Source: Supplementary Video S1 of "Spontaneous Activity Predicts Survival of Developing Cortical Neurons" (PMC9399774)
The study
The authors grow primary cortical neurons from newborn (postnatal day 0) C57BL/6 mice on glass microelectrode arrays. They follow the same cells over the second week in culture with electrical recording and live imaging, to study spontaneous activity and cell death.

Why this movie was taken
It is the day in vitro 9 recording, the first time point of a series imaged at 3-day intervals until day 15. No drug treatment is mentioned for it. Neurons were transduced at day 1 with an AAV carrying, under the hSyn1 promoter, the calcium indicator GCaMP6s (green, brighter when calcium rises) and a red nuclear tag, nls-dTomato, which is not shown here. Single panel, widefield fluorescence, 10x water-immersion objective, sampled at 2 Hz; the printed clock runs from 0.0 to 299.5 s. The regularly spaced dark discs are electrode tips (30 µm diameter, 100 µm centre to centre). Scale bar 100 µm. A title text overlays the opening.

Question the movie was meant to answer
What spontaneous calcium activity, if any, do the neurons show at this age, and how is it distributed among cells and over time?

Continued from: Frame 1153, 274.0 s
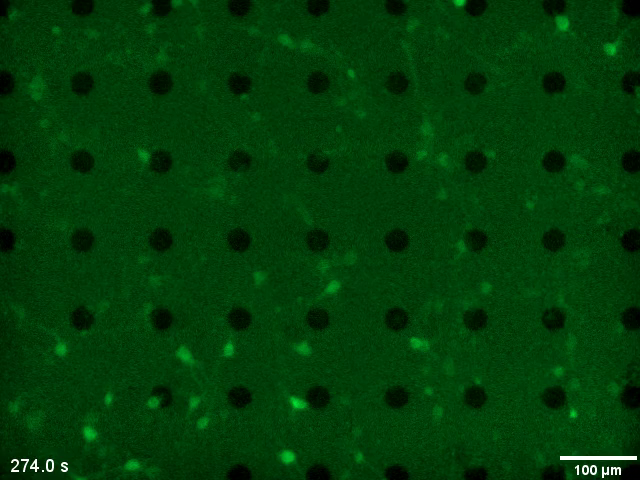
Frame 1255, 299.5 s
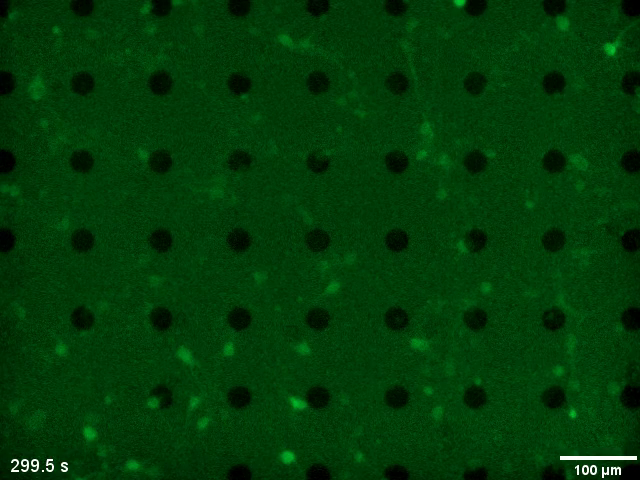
The network ends the recording without a new population burst, but it has not returned to rest. The lower-left somata keep losing signal, including the two that had held it longest, yet many remain several times brighter above the haze than at 223.5 s. The central soma with the short process dims mainly after 278.5 s, and the soma beside the electrode near the upper-left cluster peaks at 280 s and again, more weakly, near 286.5 s before fading. These different courses fit firing that tapers cell by cell better than bleaching alone.

Individual neurons can still fire: a cell near the centre-right group brightens briefly around 283 to 287 s. The neuron near the upper-right corner and its neurite stay bright to 299.5 s, a sustained signal present throughout this interval rather than a new burst. The small lower-right soma remains bright.

Over five minutes, this day-9 culture therefore combines sparse single-cell activity with irregular, partial bursts in at least two largely separate sets of neurons. That suggests working but immature recurrent synapses; calcium alone cannot tell which cells will survive.

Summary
Newborn mouse cortical neurons, nine days in culture, fire spontaneously. Firing admits calcium, which GCaMP6s reports, and synapses probably recruit other neurons, although no synapse was blocked here to prove it. The recording opens on the falling phase of a multicellular burst that clears by about 3 s. A largely different group builds from 4.5 s, steps up together near 8 s, and recruits lower-left neurons one by one to about 27 s; many of these then fade slowly until about 140 s. Meanwhile single cells fire, and small distributed events occur near 64 s and, with about 30 sites across 800 µm, at 84.5 to 86.5 s. Short bursts follow at 183 to 184.5 s and 195 to 195.5 s, mostly clearing within 2 to 5 s. The slow group then returns: weakly at 224 to 226 s, more strongly at 235 to 237 s, and from 242 s in a sustained event that again recruits lower-left neurons to about 261 s. At 299.5 s many of these somata remain brighter than at 223.5 s, so the network has not returned to rest.

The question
The movie answers clearly that day-9 neurons are spontaneously active, and partly how that activity is distributed. It is sparse and uneven: some cells fire alone (119.5 and 122.0 s), others join partial bursts spanning hundreds of micrometres (8.5, 84.5, 183.0 and 195.5 s), and the lower-left group stays active for tens of seconds (23.5, and 247.0 to 274.0 s). Quiet intervals are irregular (143 to 182 s and 202.5 to 223 s). No event lights every visible neuron. The active fraction, spike counts and most burst leaders remain unresolved, because silent cells are nearly invisible, the nuclear tag is not shown and sampling is 2 Hz. One five-minute recording cannot show change with age.

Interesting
First, two largely separate sets of neurons recur. Of 36 sites falling after 0.0 s, all but one fire again at 183 or 195.5 s, and only four join the rise at 240 to 250 s. The other set rises near 8 s and again near 243 s, in almost the same order across 30 sites (rank correlation 0.91). Even the two short bursts differ: most of the strongest cells at 183 s stay dark by 195.5 s. These could be synaptic ensembles or cell types. I am fairly confident of the recurrence, though the long sequence repeats only once, and less of the cause. Longer recordings, then GABA staining, would test this.

Second, calcium falls within seconds after short bursts but over tens of seconds in lower-left cells. Tapering firing or mitochondrial release could explain it. The contrast is clear, the mechanism a guess; simultaneous electrode spikes, or blocking NMDA receptors or mitochondrial calcium uptake, would separate these.

Third, the small lower-right soma stays bright, within about 10%, while its neighbours burst. It may be stressed, or simply express more indicator. In the day-12 and day-15 recordings of the same field no such soma is visible at that place, while its neighbours are still there and fire. Death is the likeliest reason, but one cell proves no rule, and detachment or lost expression would look the same. The nuclear tag in that cell, with a cell-death marker, would decide.

